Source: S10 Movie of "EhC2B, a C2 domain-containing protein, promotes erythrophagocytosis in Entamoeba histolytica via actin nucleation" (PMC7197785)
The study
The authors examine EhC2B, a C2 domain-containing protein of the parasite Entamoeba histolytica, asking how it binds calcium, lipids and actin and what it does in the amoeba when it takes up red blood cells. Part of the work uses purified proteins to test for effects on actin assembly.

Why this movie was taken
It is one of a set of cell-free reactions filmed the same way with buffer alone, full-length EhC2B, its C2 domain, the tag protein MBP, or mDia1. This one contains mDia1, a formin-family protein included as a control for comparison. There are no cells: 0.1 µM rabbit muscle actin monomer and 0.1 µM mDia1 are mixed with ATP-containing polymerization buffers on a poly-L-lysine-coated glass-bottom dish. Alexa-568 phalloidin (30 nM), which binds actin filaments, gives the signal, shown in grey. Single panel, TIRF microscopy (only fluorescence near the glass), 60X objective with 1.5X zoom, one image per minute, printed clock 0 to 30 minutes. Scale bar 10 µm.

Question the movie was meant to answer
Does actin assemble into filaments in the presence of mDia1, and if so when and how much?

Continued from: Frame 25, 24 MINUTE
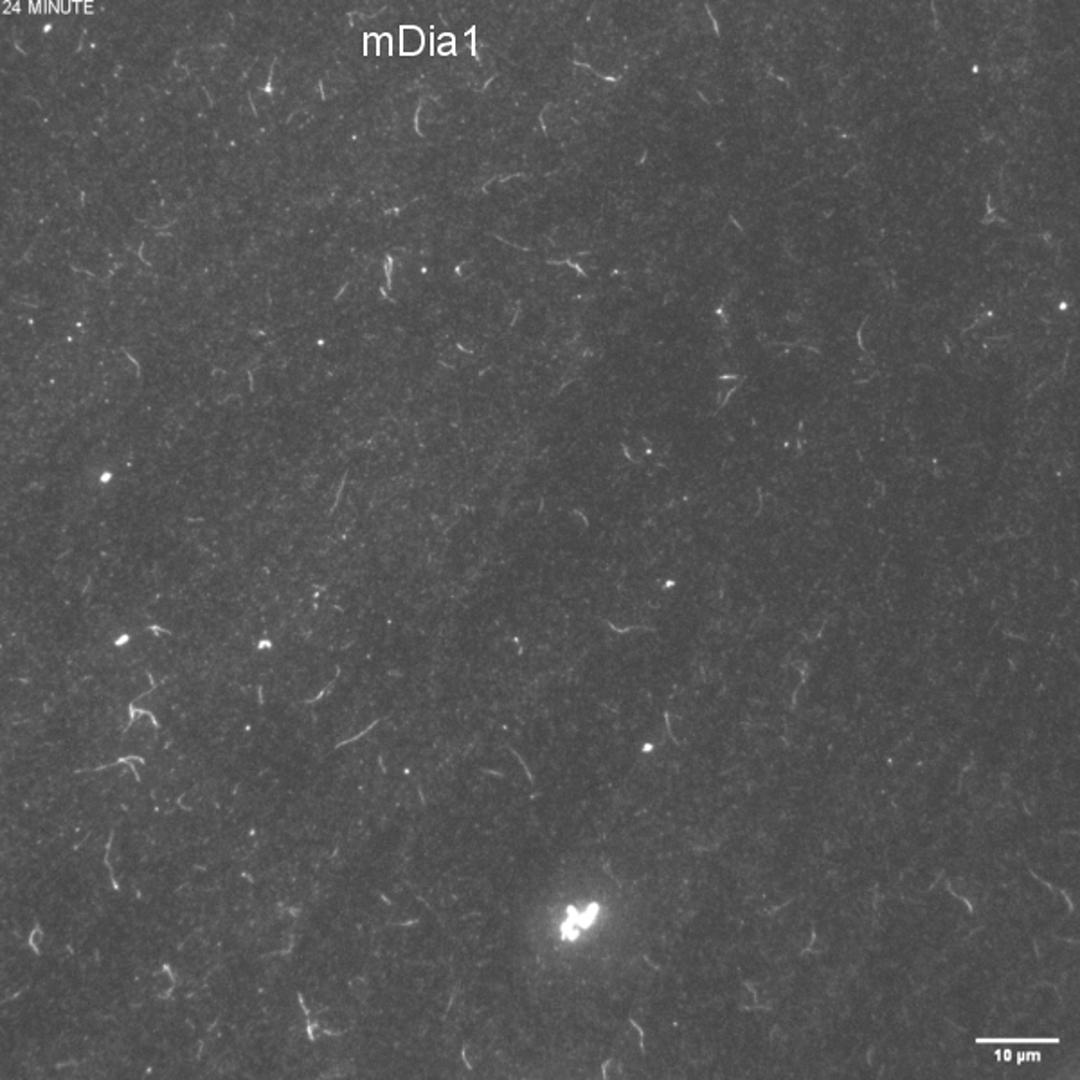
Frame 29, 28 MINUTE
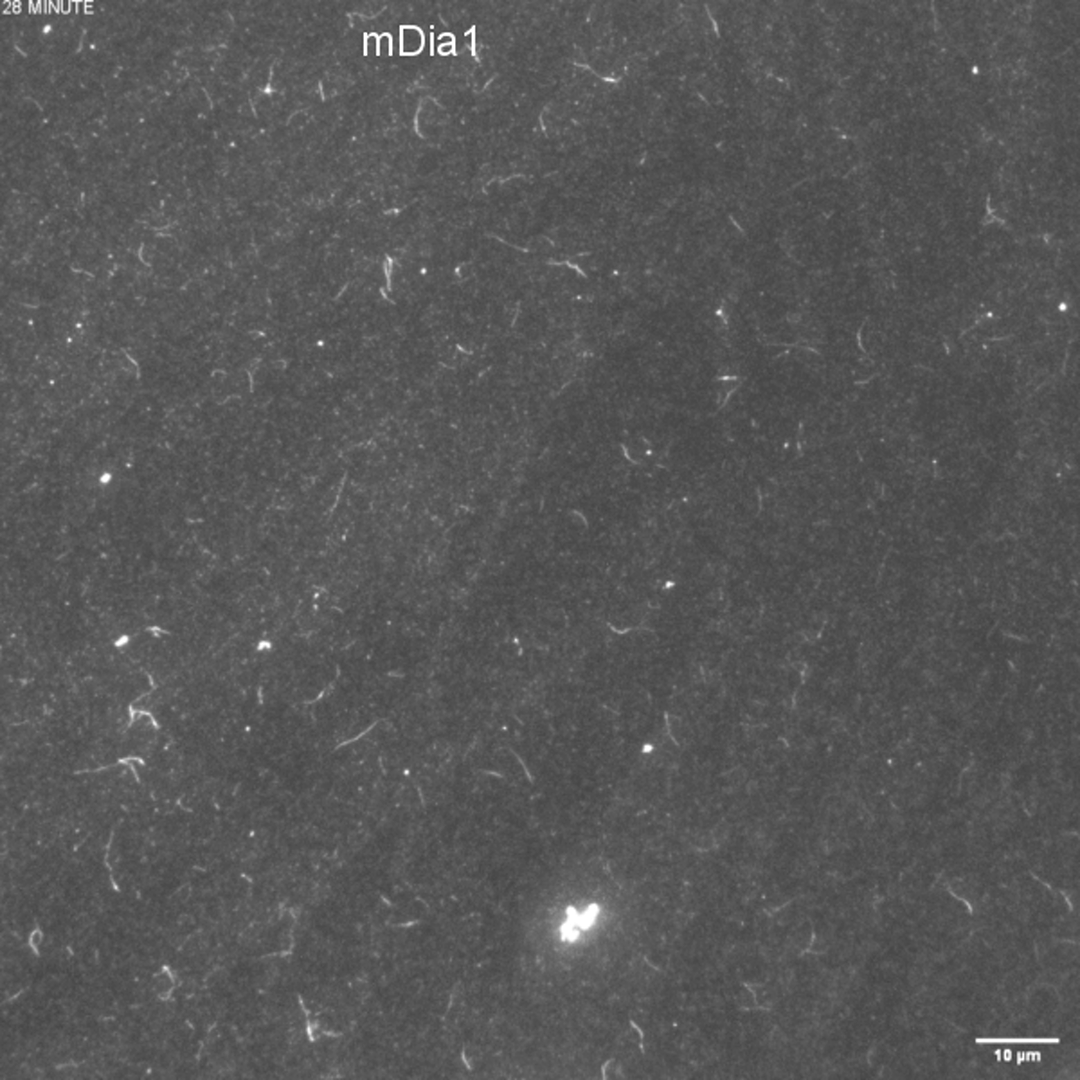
The long filaments stay at their plateau through minute 28, neither lengthening nor shortening measurably, and I see no convincing arrival of another long one. The roughly 6 µm filament between the compact group and the left edge keeps its ends within about 0.3 µm. That limits net growth to roughly half a subunit per second. An unobstructed, phalloidin-stabilised barbed end in 0.1 µM free actin should manage about one, so free actin is probably partly depleted or the ends are obstructed by poly-L-lysine. Slowing by mDia1 is a minor candidate, since in other work its barbed ends stay mostly open even without profilin (PMC6056239).

Between these filaments the signal is not at a plateau: haze and fine specks keep rising across the field while filament brightness stays level. This is most easily read as short polymer still accumulating or being labelled at the glass, though dye sticking to the surface would look similar.

The compact group gains slightly to about minute 25, then holds steady. Its lobes stay nearly merged, saturation hides its core, and nothing grows out of it.

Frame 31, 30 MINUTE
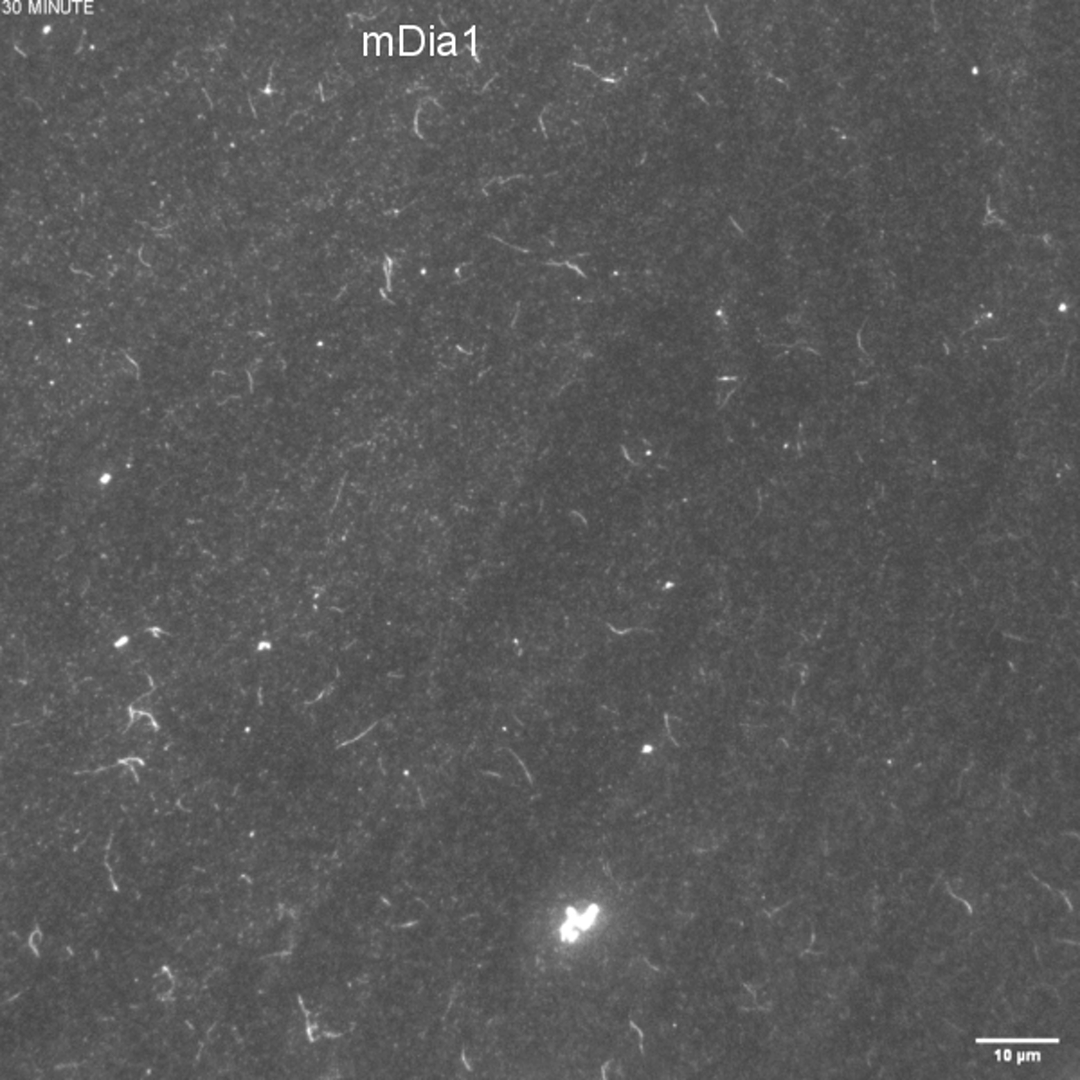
The reaction ends with its long filaments at a plateau but with fine signal still building on the glass: from minute 28 to 30, attached filaments keep their ends, curvature and average brightness, and no new long filament convincingly appears. The grainy haze between them rises a little further, so short or newly labelled polymer is probably still collecting there. The compact group is steady, with the same lobed outline and no further spread of its glow, although saturation could hide a slow gain.

Over the whole movie, actin does assemble with mDia1 present: filaments appear within a minute, build up mainly over the first 8 to 12 minutes, then are joined by only occasional large arrivals. Small specks and haze follow a different course, rising from about minute 8 to the end. The filaments stay short, most of them under 2 µm, which would fit many nuclei sharing a small actin supply, but pinning, uneven labelling and capture from solution also shape what reaches the glass. In the companion movies with buffer or MBP, far fewer structures appear and haze does not build up in this way, which supports a nucleating effect of mDia1, with one field of each as the limit of that comparison.

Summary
This cell-free system builds filaments from ATP-actin. Nucleation is the slow step, and in other work mDia1 speeds it by stabilising early nuclei and staying at barbed ends. Phalloidin reports the polymer, but it binds slowly and also stabilises it. At minute 0 the glass carries almost no resolvable polymer beyond one faint streak. Short filaments appear by minute 1, most of them under 2 µm with a minority of 2 to 5 µm or more. They become more numerous and brighter, mainly until minutes 8 to 12. Most then keep their length, curvature and average brightness, probably pinned by poly-L-lysine with little free actin above the critical concentration. Around minutes 6 to 9, 13 to 15 and 22 a few filaments appear at or near full length within a minute, so they were probably captured from solution. From about minute 8 to the end, small specks and a grainy haze keep building between the filaments, probably short polymer accumulating or being labelled at the glass. The compact group at the early streak gains signal up to about minute 25, but sends out no filaments.

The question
Yes, actin assembles with mDia1 present. The field is nearly empty at minute 0, filaments appear by minute 1, and minute 8 shows many scattered across it. The long filaments change little after minute 12, while fine signal rises to minute 30. The companion movies give the amount some meaning: by the same measure, distinct bright structures number about 205 here at minute 4, against about 38 with buffer, 15 with MBP, 24 with the C2 domain and 162 with full-length EhC2B. Near the end they number about 470 here, against about 60, 45, 50 and 220. Buffer still forms some polymer, as sparse specks that turn into compact bright bodies, and MBP gives a few long, tangled filaments. Many more, mostly short filaments therefore fit faster nucleation by mDia1. The limits are one field per condition, display ranges that may differ, counts that mix assembly, capture and slow labelling, and 30 nM phalloidin, which can mark at most about a third of 100 nM actin. Elongation is not convincingly shown, and mDia1 itself is unseen.

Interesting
1. Fine signal between filaments rises for some twenty minutes after the long filaments have levelled off. Many specks stay fixed to the glass, filament brightness does not rise with them, and background haze in the buffer, MBP and EhC2B movies stays flat or falls. Short, unresolved filaments fit best: mDia1 is at 0.1 µM, equal to the actin, so nuclei could be many and actin for each scarce. Dye sticking to the glass is the alternative. Directly labelled actin, with and without mDia1, and electron microscopy of the surface would decide.

2. Some filaments appear several micrometres long within a single one-minute interval. Assembly in solution followed by capture is likely, since 0.1 µM actin should add only about 0.2 µm per minute. One captured filament did seem to lengthen by about 1 µm between minutes 13 and 18, near that rate, but labelling could mimic it. Directly labelled actin imaged every few seconds, on a surface with sparse tethers, would test this.

3. The compact group keeps gaining signal after single filaments level off. It could be an aggregate or bundle that captures filaments, or dense actin that phalloidin enters slowly. Similar bright bodies form with buffer alone, so they do not need mDia1. Two-colour actin, added in sequence, at lower exposure would separate these.

4. Many filaments stay hooked or curved, although actin's persistence length in other work is 10 µm or more. Poly-L-lysine probably locks in thermal bends, and this may block end growth. Weaker tethering should let filaments straighten, fluctuate and perhaps elongate.

